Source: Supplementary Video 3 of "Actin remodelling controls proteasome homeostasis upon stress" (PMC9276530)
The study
The authors use budding yeast to ask how cells control translation of ADC17, an mRNA encoding a chaperone that helps assemble the proteasome, when the growth kinase complex TORC1 is inhibited with rapamycin. They follow single mRNA molecules in cells.

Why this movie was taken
It is part of the live imaging of a translation reporter, ADC17-SunTag, in yeast. The reporter mRNA is labelled by PCP-GFP (green). The protein made from it carries repeated SunTag epitopes, which are bound by the antibody fragment scFv-mCherry (magenta) as they are made. By design, a green spot with magenta signal is read as an mRNA being translated, and a green spot alone as one not being translated; overlap looks white. One merged panel. The caption does not say whether these cells were given rapamycin, nor state the strain beyond the reporter. The printed clock runs from 00:00 to 00:59 over 120 frames, probably minutes:seconds (about 0.5 s per frame), but the unit is not stated. Scale bar 3 µm.

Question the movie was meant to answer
Do individual ADC17 reporter mRNAs carry the translation signal, and how do the two signals behave over time?

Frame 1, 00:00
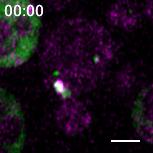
Each ADC17 reporter mRNA is followed here together with the protein being made on it. PCP-GFP binds hairpins in the RNA and marks the molecule wherever it goes. As ribosomes move along the coding region, SunTag epitopes emerge from them and capture scFv-mCherry from the cytosol, so a translating mRNA should gather antibody signal and carry it along. When ribosomes finish, the tagged proteins should diffuse away. The chaperone Adc17 helps assemble proteasomes, and the study asks how its synthesis is controlled when TORC1 is inhibited; whether these cells received rapamycin is not stated.

At the start, the central cell already holds mRNAs in different states. One strong PCP-GFP focus is loaded with scFv-mCherry, consistent with several ribosomes on one message, although its size, about 1 µm, could also mean a few mRNAs together. A neighbouring focus has PCP-GFP with almost no scFv and reads as untranslated, while a third, touching the bright one, has little. Across the cell, a dimmer focus carries modest, slightly offset scFv, probably because it moved between exposures. Unbound scFv fills the cytosol, so antibody is available. The foci lie near what may be a bud. Neighbouring cells show diffuse GFP-channel signal without clear foci, so they say little about translation.

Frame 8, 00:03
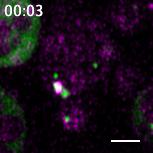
Over about three seconds the loaded mRNA focus keeps its scFv-mCherry and hardly moves, as expected if elongating ribosomes hold their unfinished chains on the message. Yeast ribosomes add only a few amino acids per second (about 4 for one measured gene, PMC9432724), so reading a long tagged coding region takes tens of seconds or more and little turnover should show yet. Its low mobility fits a heavy polysome, a cluster or tethering.

The PCP-GFP focus beside it stays close yet mostly lacks scFv, so being next to a translating message does not load it. The third, touching focus fades and returns, probably by moving in depth, and now shows mainly PCP-GFP. The dim mRNA across the cell drifts about 0.7 µm; its weak scFv flickers too much to call translation stopped.

In the bud-like compartment, an mRNA comes into view with little scFv and moves roughly 1 µm toward the larger cell body. It probably entered the focal plane, and the movement fits diffusion. One neighbouring cell now also shows a PCP-GFP focus, with little scFv, so the reporter mRNA is not confined to the central cell.

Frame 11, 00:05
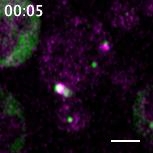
A second antibody-loaded ADC17 reporter mRNA comes into view at the far side of the central cell, so translation is probably not confined to the large bright focus. A blurred scFv-mCherry patch was already there, and it sharpens within about a second into strong scFv beside a weaker PCP-GFP signal. Ribosomes could hardly build that many epitopes so quickly, so an already translating message probably moved into focus. The roughly 0.3 µm offset between signals fits motion between exposures; a released protein cluster passing an mRNA is less likely.

The nearby dim mRNA barely moves, and its scFv rises and falls within a second, too fast to indicate ribosomes loading and finishing. The untranslated neighbour closes on the bright focus and is no longer resolved, through overlap or loss of focus. The third focus's gain in scFv may include spillover. The bud-like compartment's mRNA stays there, scFv-poor, its halted approach supporting diffusion over directed transport.

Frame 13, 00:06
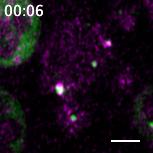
The second antibody-loaded ADC17 reporter mRNA keeps its scFv-mCherry as it moves about 0.3 µm, and the gap between its PCP-GFP and scFv signals, about 0.3 µm before, almost closes. Travelling together over a second favours nascent chains tethered to a message over a chance encounter with released protein, and fits my guess that motion between exposures caused the gap.

The third focus, touching the bright one, disappears within half a second, leaving only faint scFv. Losing its PCP-GFP too means the RNA itself moved, out of focus or into the bright focus, rather than stopping translation. The bright focus stays in place while its PCP-GFP-rich edge shifts around it, perhaps from several mRNAs jostling in a cluster.

The dim mRNA, almost stationary, regains weak scFv, again within its usual flicker. In the bud-like compartment, the scFv-poor mRNA steps one way and then back by about 0.5 µm, as expected for diffusion.

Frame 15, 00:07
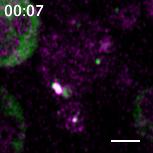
The ADC17 reporter mRNAs keep moving through the thin focal plane, which changes their signals faster than translation could. The second antibody-loaded mRNA stays compact for half a second, then PCP-GFP and scFv-mCherry blur and fade together. That fits the whole message leaving focus; finished translation should remove scFv but leave PCP-GFP.

Beside the bright focus, a blurred PCP-GFP focus with little scFv returns, either the third focus or the untranslated neighbour. Its return favours movement in depth over merging into the bright focus. The bright focus shifts its PCP-GFP edge to one side and then stretches, strengthening my guess that it holds several messages, most carrying scFv.

In the bud-like compartment, the scFv-poor mRNA gains clear scFv within a second while moving only about 0.25 µm. Elongation is probably too slow to add so many epitopes, so a passing scFv-bound protein or another, loaded mRNA is likelier; if the signal stays and travels with it, translation becomes more plausible. The dim mRNA drifts 0.5 µm, its scFv low again.

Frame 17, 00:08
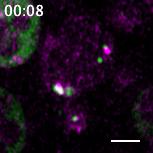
The second antibody-loaded ADC17 reporter mRNA returns to focus still carrying scFv-mCherry, which supports the whole message having drifted in depth rather than finished translation. PCP-GFP and scFv sharpen together within a second, and scFv moves from slightly on one side of the RNA to about 0.4 µm on the other, so motion between exposures explains the gap better than a fixed channel misalignment. About 1.5 µm away, the dim mRNA sharpens with almost no scFv, so loaded and probably untranslated messages share the same cytosol.

In the bud-like compartment, the mRNA loses most of its scFv within half a second and regains only a little, while hardly moving. This weakens the translation reading and favours a brief encounter with scFv-bound protein. A lone scFv spot also crosses the central cell's far side for one frame, perhaps released protein or a small aggregate, although its mRNA could have been missed. The bright focus stays loaded and in place.

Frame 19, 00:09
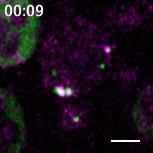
The ADC17 reporter mRNA beside the bright focus now appears to carry nascent protein, so my 00:07 description of it as having little scFv-mCherry held only while it was blurred. Over about a second its PCP-GFP sharpens and scFv rises with it, first partly to one side and then overlapping the RNA. The joint rise suggests a modestly translating message settling into focus rather than new initiation, although spillover from the bright focus may add some scFv. Because its identity was lost earlier, it can't be said to have switched from untranslated to translated.

The second loaded mRNA keeps its scFv almost in place, the gap to its PCP-GFP nearly closed. The dim mRNA moves about 0.7 µm away, still scFv-poor, so the two are separate molecules in different states. Another scFv-poor mRNA appears about 2 µm from the bright focus, probably from another depth. The bud-like compartment's mRNA regains and loses scFv within a second, again too fast for a round of translation.

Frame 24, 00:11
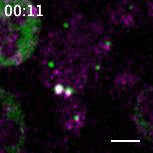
The central cell now shows a clear contrast between ADC17 reporter mRNAs in focus. The message beside the bright focus gains and holds strong scFv-mCherry for over a second while about 1 µm away and usually separated by a dark gap, so spillover is less likely and nascent chains more likely. The scFv-poor mRNA 2 µm from the bright focus sharpens and moves about 0.8 µm, yet its PCP-GFP brightens without scFv. Sharper focus should have revealed attached chains, so it is probably untranslated.

The bright focus draws in its PCP-GFP-rich edge and becomes compact, as if its messages now overlap; its scFv load persists.

The second loaded mRNA dims in both signals and recovers within a second, again fitting movement in depth. It ends with PCP-GFP but much weaker scFv: chain release is possible, but one frame cannot separate it from motion between exposures. The bud-like compartment's mRNA still flickers in scFv, and another scFv-poor mRNA appears at the cell's far edge.

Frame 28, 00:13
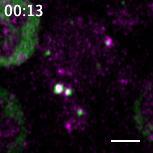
The second loaded ADC17 reporter mRNA still carries nascent protein, so chain release, which I left open at 00:11, is now unlikely. Its scFv-mCherry overlaps the PCP-GFP, separates by over half a micron, then returns strongly on the other side. The RNA itself moves a few tenths of a micron per frame, so most of that gap probably reflects motion between exposures rather than chains stretching so far.

Two scFv signals without PCP-GFP now last a second or more. One, between the bright focus and the scFv-poor mRNA, moves little; the scFv-poor mRNA jumps about 1 µm in half a second and leaves it behind, so the two are not tethered. The other, deep in the bud-like compartment, hops about 1 µm between successive frames and stays more than 1 µm from the mRNA there. It may be a mobile protein particle, or different ones passing, which suits my idea of brief encounters. The stiller spot is more likely a cluster or aggregate, or a message whose PCP-GFP is undetected.

The bright focus and its translating neighbour stay about 1 µm apart, both loaded, while the dim mRNA fades, probably out of focus.

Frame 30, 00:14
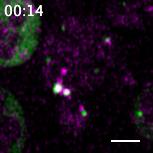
The loaded ADC17 reporter mRNAs keep their nascent protein, while scFv-mCherry also gathers where no mRNA is seen. The spot above the bright focus dims, then returns stronger within about 0.4 µm of its old place. That low mobility favours a cluster, or a message whose PCP-GFP is undetected, over one freely diffusing protein. A fainter scFv patch now lies between it and the bright focus; release from the cluster is possible, but the focus shows no clear loss of scFv.

In the bud-like compartment, the separate scFv spot disappears, and half a second later scFv lies beside the mRNA, about 0.5 µm away. Another passing encounter remains likelier than new synthesis. The second loaded mRNA swings its scFv to the opposite side, then dims in both signals, again fitting movement in depth.

A neighbouring cell shows a strong PCP-GFP focus with little scFv for two frames. Diffuse scFv is present there, so this mRNA is probably untranslated rather than short of antibody.

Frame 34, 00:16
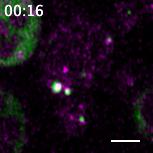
The ADC17 reporter mRNAs hold their different states over another two seconds, with no clear start or finish of translation. The bright focus and its neighbour stay loaded about 1 µm apart. The neighbour's scFv-mCherry repeatedly lies 0.2 to 0.4 µm off the PCP-GFP, toward the bright focus, then overlaps it; small movements between exposures could do this, and spillover from the bright focus could bias the direction. The second loaded mRNA blurs and refocuses almost in place, still carrying scFv.

The scFv spot without PCP-GFP moves only about 0.2 µm, further favouring a cluster, aggregate or undetected message over free protein. The faint patch below it vanishes within half a second with no lasting loss from the bright focus, giving release little support.

In the bud-like compartment, the mRNA moves about 0.6 µm and loses its scFv, overlaps scFv once, then is mostly bare, consistent with brief encounters. The neighbouring cell's mRNA stays scFv-poor as its PCP-GFP dims and smears along the cell edge, probably through movement.

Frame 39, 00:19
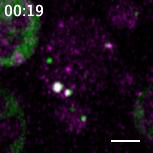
An apparently untranslated ADC17 reporter mRNA joins the loaded messages in the central cell's focal plane. A faint PCP-GFP haze at the cell's edge precedes it by about a second, then a sharp focus appears nearly 1 µm away and brightens without gaining scFv-mCherry. This fits RNA moving in from another depth; whether it was seen earlier is unknown. A scFv spot appears about 1.2 µm away in the last frame, too far apart to read as its nascent chains.

The bright focus, its neighbour and the second loaded mRNA all keep scFv. In the neighbour, scFv shifts off the RNA toward the bright focus and back within half a second, while the bright focus's PCP-GFP edge disappears beneath scFv, again fitting local rearrangement rather than new translation. The scFv-only spot stays within about 0.3 µm, still unlike free protein.

The bud-like compartment's mRNA barely moves and remains mostly scFv-poor despite diffuse scFv around it, so antibody shortage is an unlikely explanation.

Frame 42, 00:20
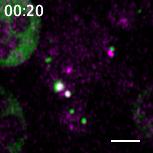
A second apparently untranslated ADC17 reporter mRNA settles into the bud-like compartment's focal plane, while the loaded messages keep their nascent protein. Its faint PCP-GFP sharpens over 1.5 seconds without lasting scFv-mCherry. The other mRNA there meets scFv for one frame, about 0.5 µm away, then is bare again, so both are probably untranslated despite available antibody.

The bright focus's neighbour tests the translation reading: its scFv drops until PCP-GFP dominates, then fully overlaps the RNA a second later. Release and reloading could hardly be that fast, so its chains probably moved relative to the focal plane or between exposures. The second loaded mRNA's scFv passes from one side of the RNA to the opposite side in half a second, still bright.

The scFv-poor mRNA near the cell edge wanders about 0.8 µm and returns. The scFv spot 1.2 µm from it is gone within half a second, supporting their independence. The persistent scFv-only spot barely moves.

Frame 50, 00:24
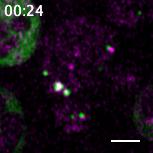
The translating and apparently untranslated ADC17 reporter mRNAs keep their separate states for another four seconds, even when they pass close together. At 00:23 a PCP-GFP focus without scFv-mCherry appears about 1.5 µm from the second loaded message and half a second later is about 1 µm from its RNA, less than that from its scFv, yet stays bare. Then only a faint focus remains over 2 µm away, perhaps the same mRNA leaving the focal plane. The loaded message dims, recovers, and its scFv ends on the other side.

In the bud-like compartment, the mRNA farther from the bright focus repeatedly overlaps modest scFv for about three seconds while barely moving; the other stays mostly bare. This weakens my 00:20 reading that both are untranslated: one may carry a few nascent chains, though repeated encounters with scFv-bound protein remain possible.

The bright focus stays loaded. Its neighbour ends richer in PCP-GFP, but earlier dips reversed within a second, so release is not established. The cell-edge mRNA wanders over 1 µm, still scFv-poor, while the scFv-only spot shifts just 0.3 µm.

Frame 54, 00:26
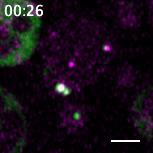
The loaded ADC17 reporter mRNAs still carry nascent protein, and the neighbour's apparent scFv-mCherry loss at 00:24 reverses within half a second, then partly recurs and recovers. That is too fast for release and reloading, so small movements in depth or between exposures are the likelier cause. The neighbour also closes from about 1 to 0.8 µm from the bright focus, making spillover harder to exclude.

The second loaded mRNA shows PCP-GFP and scFv about half a micron apart, then overlapping; both dim and sharpen together, as expected for tethered chains moving in depth. The faint bare focus beyond it lingers for half a second and disappears, so whether it was the earlier close passer stays uncertain.

The bud-like compartment ends with one resolved mRNA bearing partial scFv, through overlap or loss of focus, so its possible few nascent chains remain unproven. The cell-edge mRNA fades while scFv-poor, probably leaving focus. The scFv-only spot stays within 0.3 µm.

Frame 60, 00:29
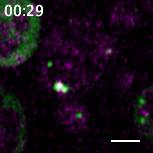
The two ADC17 reporter mRNAs in the bud-like compartment are both still there, so the single focus at 00:26 was probably overlap. They touch, merge, then separate from about 0.7 to 1.2 µm within a second, and when resolved neither holds much scFv-mCherry. This weakens my 00:24 suggestion that one carries a few nascent chains. One then fades, probably out of focus.

The bright focus stays loaded. Its neighbour's scFv still rises and falls, now only about 0.6 µm away, where spillover matters. The second loaded mRNA keeps some scFv, but less than at 00:26, even when its PCP-GFP sharpens. Partial chain release is possible, though depth or bleaching could explain it; a lasting bare mRNA would support release.

The cell-edge mRNA returns sharply without scFv, supporting its earlier exit from focus. The scFv-only spot dims in place. In a neighbouring cell, two scFv-poor mRNAs flank a separate scFv spot, roughly 0.8 µm from the nearer, so apparently untranslated messages are not unique to the central cell.

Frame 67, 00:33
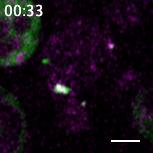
The second loaded ADC17 reporter mRNA regains strong scFv-mCherry, so the partial chain release I considered at 00:29 is now less likely. Its PCP-GFP first looks nearly bare, with scFv beside it, then scFv covers the RNA, shifts off and covers it again, all within about three seconds. Movement between exposures or through the focal plane explains this better than finishing and reloading. The bright focus and its neighbour stay in place; the neighbour's scFv still varies, with spillover possible.

In the bud-like compartment, the scFv-poor mRNA moves about 0.8 µm toward the larger cell body, then vanishes. A dimmer mRNA with scFv appears nearby one to two seconds later. It may be a different message, so new translation cannot be inferred.

The cell-edge mRNA wanders while remaining scFv-poor, and the scFv-only spot fades until it barely exceeds the unbound scFv around it. The neighbouring cell's two mRNAs disappear within half a second, too abruptly to read as RNA decay.

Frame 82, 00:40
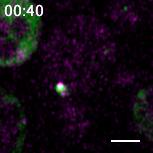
The bud-like compartment gives suggestive but broken evidence for translation: an ADC17 reporter mRNA there stays in view for about four seconds while moving roughly 0.6 µm, and scFv-mCherry repeatedly overlaps it, clearly at first and again at 00:37. In between, around 00:35 to 00:36, its PCP-GFP is nearly bare in three frames, with scFv 0.4 to 0.7 µm to the side. Nascent chains displaced between exposures could do this, but so could repeated encounters with scFv-bound protein. Both signals then vanish within half a second, fitting loss of focus. Its link to the earlier bare mRNA remains unknown.

The second loaded mRNA dims in both signals by 00:35 and stays faint for longer than before. PCP-GFP briefly returns at 00:39 with little scFv, so chain release is again possible, but depth, bleaching or another mRNA could also explain it.

The neighbour fades into the bright focus, resolves again at 00:40 with strong scFv, then is lost half a second later, so it disappears by overlap or depth while still loaded. The remaining focus stays loaded. The cell-edge mRNA moves about 1.5 µm inward, still without scFv, then disappears. Two neighbouring cells also show PCP-GFP foci with little scFv, so apparently untranslated messages occur in several cells.

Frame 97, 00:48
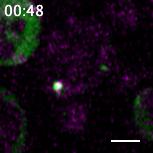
The bright ADC17 reporter focus still carries strong scFv-mCherry after 48 seconds, moving only about 0.3 to 0.4 µm in these eight. Its scFv relative to PCP-GFP is about a quarter below the start, but unbound scFv in the cytosol has fallen by about 40%, so bleaching probably accounts for the slow decline; the display was saturated early, so the true loss may be larger. Steady initiation, with new ribosomes replacing those that finish, would sustain the load, but slow or stalled ribosomes would look the same. A drug that blocks initiation could separate them; this movie does not.

At the central cell's far side, a dim focus briefly shows both signals, probably the second loaded mRNA, then disappears. Around 00:45 a sharp PCP-GFP focus without scFv appears nearly 2 µm away and stays about three seconds. I wanted a lasting bare mRNA as evidence of release, but this one may be a different message. Other bare mRNAs cross the cell for a second or so.

The bud-like compartment holds diffuse scFv but no clear mRNA. In one neighbouring cell, two strong scFv-poor mRNAs come together over about two seconds, merge, briefly resolve again, then leave one focus that fades, probably through overlap and loss of focus.

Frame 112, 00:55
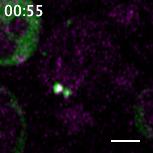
The second loaded mRNA probably had not released its protein at 00:45. Between 00:49 and 00:52, a message with PCP-GFP and scFv-mCherry appears on the central cell's far side while a bare mRNA lies 2 to 3 µm away. Their coexistence favours two separate messages in different states, although gaps in tracking leave identities uncertain. Both leave view by 00:53, too abruptly to suggest decay, and a weak focus returns briefly at 00:54.

The bright focus keeps its scFv, while its PCP-GFP-rich side shifts within it. Beside it, a focus with both signals flashes up for one frame around 00:49, and from 00:53 a faint haze sharpens into an mRNA that separates to about 1 µm by 00:55. This is probably the neighbour lost around 00:40, returning in depth or from overlap. It carries some scFv but is richer in PCP-GFP; fewer nascent chains, bleaching or spillover could explain that. Several faint, scFv-poor mRNAs appear briefly elsewhere in the cell. The bud-like compartment shows mainly diffuse scFv; a faint mRNA with scFv is there for one frame at 00:52, too brief to interpret.

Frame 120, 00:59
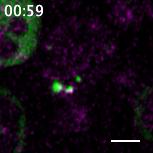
The bright ADC17 reporter focus ends the minute with much less scFv-mCherry, losing about 40% over the last four seconds while its PCP-GFP stays steady. Bleaching alone can't explain so fast a fall, because unbound scFv in the cytosol barely changes. Net release isn't evident either: scFv rises around the neighbour and the pair's total stays about level. Loaded and bare messages may be shifting within the cluster or toward the neighbour, though defocus or some chains finishing remain possible. It still carries scFv, so translation has not clearly stopped.

The neighbour's scFv varies, then is strong by 00:59 about 1.3 µm away, on the side facing away from the bright focus. Spillover is therefore unlikely, and the weak load at 00:55 probably didn't mean fewer chains. In the last frame scFv leans the same way on both foci, so movement between exposures probably contributes to such gaps.

A third mRNA sharpens nearly in place beside them with little scFv, probably arriving from another depth untranslated. The bud-like compartment still shows only diffuse scFv. Over the minute, individual mRNAs differ in apparent translation, but no start or stop is proven.

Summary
Ribosomes reading the ADC17 reporter make SunTag epitopes that bind scFv-mCherry, so a translating mRNA should carry antibody signal with its PCP-GFP until the chains are released. From 00:00 the central cell held loaded and nearly bare mRNAs side by side. A large bright focus, perhaps several messages, stayed almost in place and kept scFv throughout. Its scFv declined slowly, as bleaching of the unbound pool would predict, then fell about 40% in the last four seconds. Its neighbour was clearly loaded from about 00:11, was lost near 00:40 still loaded, and probably returned around 00:53.

A second loaded mRNA, first seen at 00:05, kept scFv through repeated dimming and refocusing until at least 00:34; later sightings are less certain. Mobile messages, including the cell-edge mRNA from about 00:19, stayed mostly bare although antibody was available. In the bud-like compartment, most mRNAs were bare; one overlapped scFv on and off for four seconds before 00:40. Most rapid changes fit movement of RNA in depth or between exposures rather than ribosomes starting or finishing.

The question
The movie answers this partly. Some reporter mRNAs carry the translation signal and others don't: at 00:08 a loaded mRNA lies about 1.5 µm from a nearly bare one, and 00:16 and 00:29 show similar contrasts. The signals stayed associated for many seconds in the bright focus and, with tracking gaps, in the second loaded mRNA, supporting nascent chains.

How translation changes over time remains unclear. Movement in depth, overlap, bleaching and offsets between signals hide any start or stop. The drop at 00:56 to 00:59 is too fast for bleaching, but scFv rose around the neighbour and the pair's total stayed level, so redistribution is as likely as chain release. At about 4 amino acids per second, measured for one yeast gene (PMC9432724), one round on a long tagged message could outlast this minute. Without a ribosome-releasing drug or known rapamycin treatment, the movie can't confirm active elongation or show a TORC1 effect.

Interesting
The bright focus moves well under a micron in a minute near the base of the possible bud, while bare mRNAs wander over a micron. It may be a cluster or heavy polysomes anchored at the cortex. In related work, stress moves assembly-chaperone mRNAs to cortical actin patches through Ede1 (PMC10792233); no actin marker is present here, so anchoring is a guess. Z-stacks and single-molecule FISH could count messages and locate them; disrupting actin and, separately, releasing ribosomes could test what holds them.

An scFv spot without PCP-GFP persists from about 00:13 to 00:30, drifting about 1 µm in small steps, and averaging its frames shows no more PCP-GFP than other lone scFv spots. It could be clustered finished protein, an aggregate, or a message with very little PCP-GFP. I'm fairly sure it isn't one free protein. FISH, puromycin in drug-permeable cells and a strain without the reporter could separate these.

The bud-like compartment receives mostly bare mRNAs, with one possibly translating before 00:40. Messages might enter buds untranslated and start there, but this is speculative, as I saw neither entry nor initiation. A bud-neck marker and fast three-dimensional tracking of many cells would test it.

